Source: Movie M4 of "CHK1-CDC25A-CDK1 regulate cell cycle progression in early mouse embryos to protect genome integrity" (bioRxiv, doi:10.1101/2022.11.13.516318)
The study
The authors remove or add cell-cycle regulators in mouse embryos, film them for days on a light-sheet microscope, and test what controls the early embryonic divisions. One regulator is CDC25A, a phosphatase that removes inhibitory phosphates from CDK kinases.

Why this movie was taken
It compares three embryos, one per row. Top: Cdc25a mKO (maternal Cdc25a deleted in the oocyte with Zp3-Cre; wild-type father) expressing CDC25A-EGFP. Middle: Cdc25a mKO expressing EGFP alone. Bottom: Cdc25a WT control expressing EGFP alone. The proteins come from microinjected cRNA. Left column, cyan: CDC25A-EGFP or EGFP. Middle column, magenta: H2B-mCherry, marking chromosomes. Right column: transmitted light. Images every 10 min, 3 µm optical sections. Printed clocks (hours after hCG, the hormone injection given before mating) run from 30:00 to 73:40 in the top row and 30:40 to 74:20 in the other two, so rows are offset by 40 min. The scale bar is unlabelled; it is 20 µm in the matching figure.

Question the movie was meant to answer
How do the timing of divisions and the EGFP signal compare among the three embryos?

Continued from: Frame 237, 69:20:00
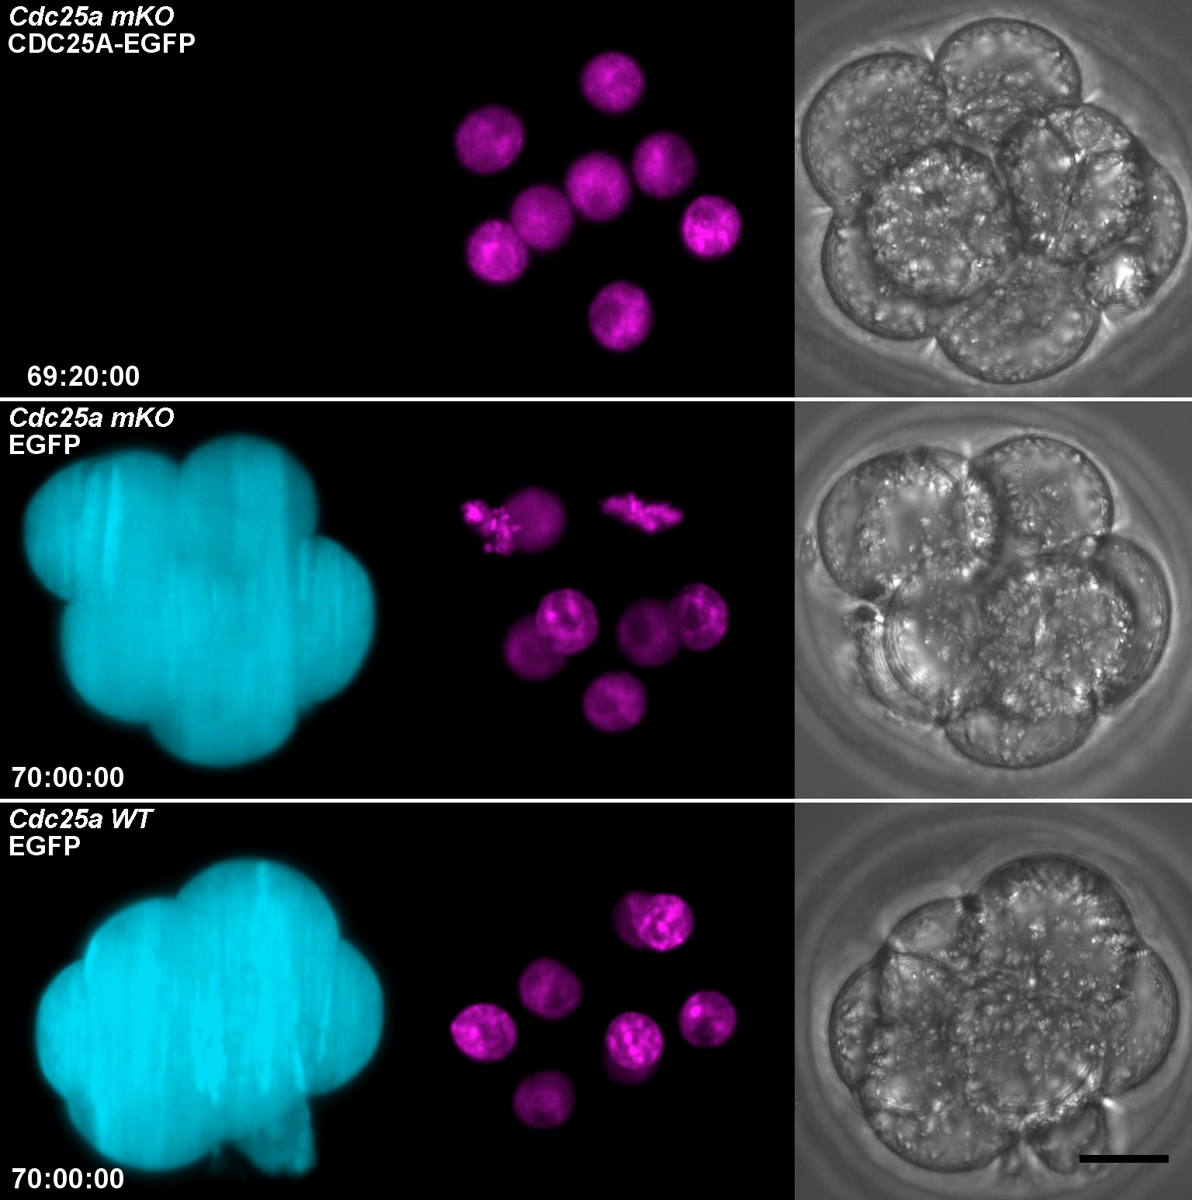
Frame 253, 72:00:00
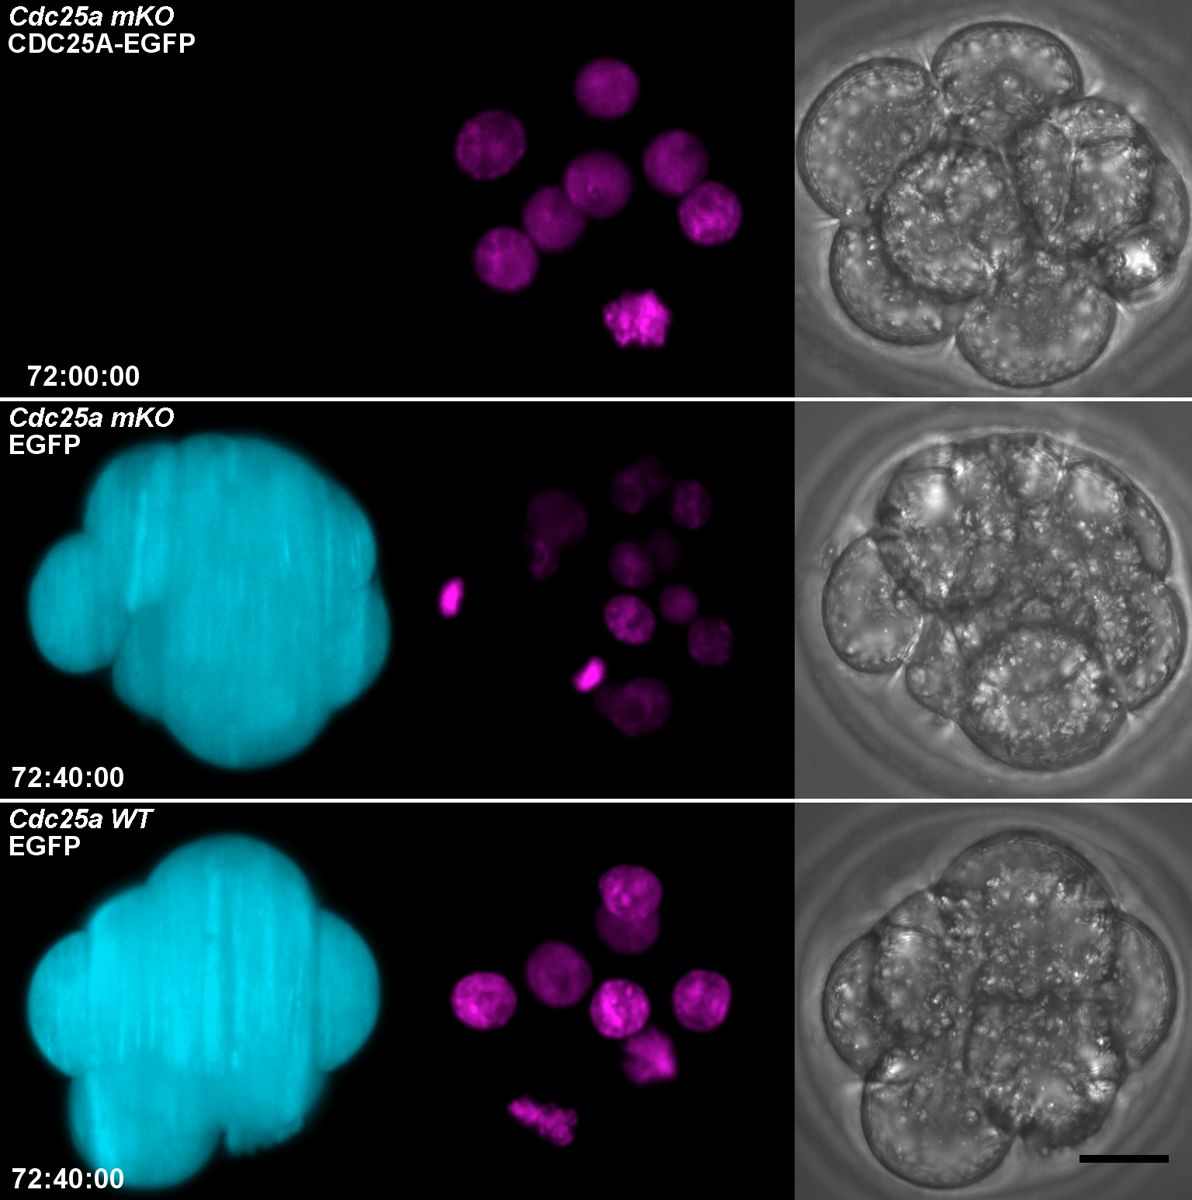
The fourth mitosis now begins in all three embryos, so none is blocked at the eight-cell stage. The EGFP-only mKO leads: its first two M-phase blastomeres have separated their chromosomes by 70:20 and have four small, decondensing nuclei by 70:50. A third, condensed by 71:00, forms a plate-like array by 71:20 and segregates by 71:30; three more condense from 71:40 and have all segregated by 72:40. The two compact sets seen then are probably sisters from a plate present at 72:30, so six of its eight blastomeres have divided, leaving about fourteen nuclei.

In the CDC25A-EGFP mKO, one nucleus intact at 71:50 has condensed by 72:00, without detectable fusion protein. In WT, two blastomeres condense by 72:30 and 72:40, one with an elongated array nearing metaphase. From the earliest third anaphases, these cells entered M phase within at most 8.5 and 9.5 h, against about 8 h in the EGFP-only mKO, so maternal loss brings no visible delay.

The WT cell with the elongated array now bulges outward, probably by mitotic rounding, so any early compaction is local or reversible.

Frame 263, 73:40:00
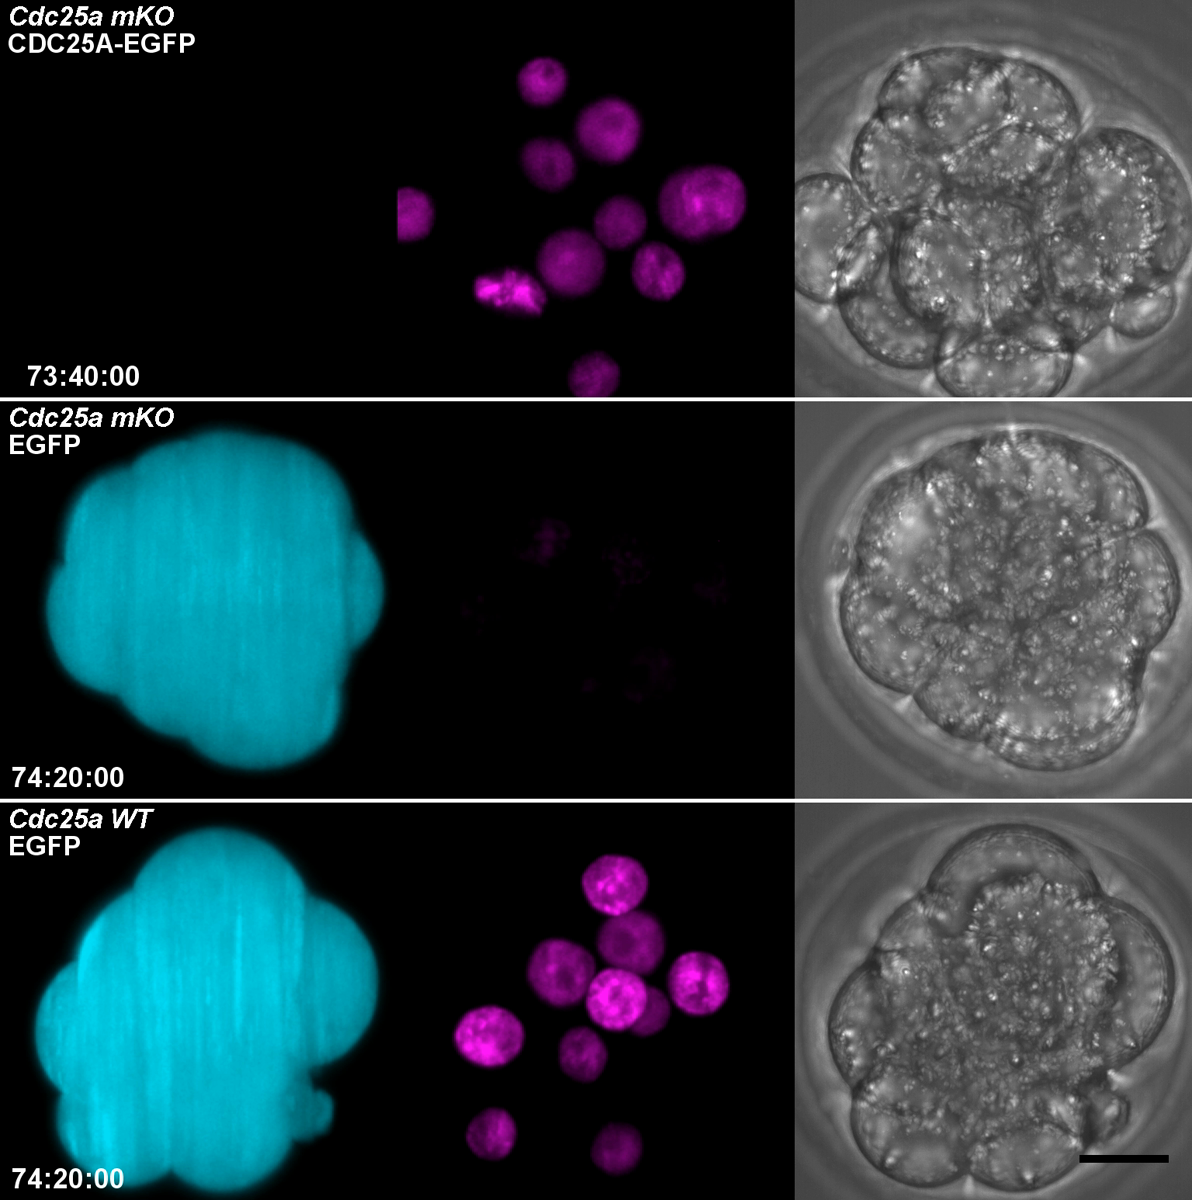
All three embryos are now passing from eight toward sixteen cells, so loss of maternal CDC25A has not stopped any of the four divisions filmed. In the CDC25A-EGFP mKO, the first mitotic blastomere separates its chromosomes by 72:30, and two more have given small interphase nuclei by 73:20, making about eleven cells. Another goes from patchy prophase-like chromatin at 73:20 to condensed chromosomes by 73:30. WT segregates its two mitotic cells by 73:00 and 73:10, reaching about ten cells, while the EGFP-only mKO, at about fourteen, has decondensed its last compact sets.

Earliest third-to-fourth anaphase takes about 8.7 h in the EGFP-only mKO, 9 h in the CDC25A-EGFP mKO and nearly 10 h in WT, so neither mKO embryo is visibly slower. CDC25A-EGFP remains undetectable, so CDC25B or paternal CDC25A probably activates CDK1.

The protruding EGFP-only mKO blastomere flattens into a smoother outline, probably E-cadherin-driven compaction, though post-mitotic relaxation contributes. Its sudden H2B-mCherry loss at 74:20 is probably an imaging dropout, like the brief blank in the top embryo.

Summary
Mouse blastomeres divide when CDC25 phosphatases relieve Wee1/Myt1 inhibition of CDK1-cyclin B, and the earliest divisions rely on oocyte-supplied regulators. All three embryos passed from one cell into the eight-to-sixteen-cell transition, so maternal CDC25A was not essential here. First anaphase came at 31:20 in the CDC25A-EGFP mKO, 33:50 in the EGFP-only mKO and 34:50 in WT. A long two-cell interphase followed, and second divisions ran from about 51 to 54 h. Third anaphases spanned 63:30–66:30, 61:40–63:00 and 63:10–67:00 respectively, with sister blastomeres often out of step. Fourth anaphases began at 70:20 in the EGFP-only mKO, 72:30 in the CDC25A-EGFP mKO and 73:00 in WT, and the round was unfinished at the end, at about 14, 11 and 10 cells. CDC25A-EGFP entered newly formed nuclei after the first mitosis, peaked near 33:00, fell to a minimum near 38:20, recovered faintly until about 40:30 and vanished by 43:00–44:10. Untagged EGFP stayed diffuse and rose until the four-cell stage. CDC25B or paternally encoded CDC25A probably sustained CDK1 activation.

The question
The movie answers partly. The EGFP comparison is clear: CDC25A-EGFP is brief and nuclear, nearly gone at 38:00, whereas untagged EGFP fills the cytoplasm and persists (38:40, 54:30, 74:20). For timing, the CDC25A-EGFP embryo is already in M phase at 30:00 and reaches first anaphase 2.5–3.5 h before the others. Its two-cell interphase is then the longest: M phase begins 19.3–19.8 h after first anaphase, against 18.5–18.7 h in the EGFP-only mKO and 16.7–17.8 h in WT. Both mKO embryos are thus 1–3 h slower at this step, and the fusion did not restore WT timing. Slow mitosis in WT narrows the gap by second anaphase (20.0–20.3, 19.2–19.3 and 17.7–19.0 h). No mKO delay common to both embryos appears later: the EGFP-only mKO leads the third and fourth divisions. With one embryo per condition, a modest two-cell delay is suggested, but neither a requirement nor a rescue is established.

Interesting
1. CDC25A-EGFP disappears while H2B-mCherry persists and untagged EGFP rises, and it briefly recovers near 40:30, so its cRNA was probably still translated after the main fall. This suggests regulated destruction that helps protect the long two-cell G2. In another movie of the study (M3), with a CDK1 inhibitor, the fusion stays bright in WT two-cell nuclei for over ten hours; a higher dose or a need for CDK1 activity could explain that. I am fairly sure of the loss, less of the cause. Proteasome inhibition, a degron mutant and cRNA measurement at matched dose would separate these.

2. The CDC25A-EGFP zygote reaches M phase early, then loses its lead. Excess CDC25A could advance the first mitosis while the two-cell cycle follows a separate timer, perhaps linked to genome activation. Confidence is low, since fertilisation time varies and filming began after M-phase entry, when the fusion is dispersed. Dose series in zygotes synchronised by IVF, including a phosphatase-dead form, would test it.

3. WT third divisions spread over about 4 h, and three of its four cells stayed condensed for 90–100 min, against 40–70 min in the mKO embryos. Spindle-checkpoint delay is possible, as is light or injection stress. The durations are well supported, the cause is not. Imaging more embryos at lower dose, with spindle markers and brief MPS1 inhibition, would discriminate.

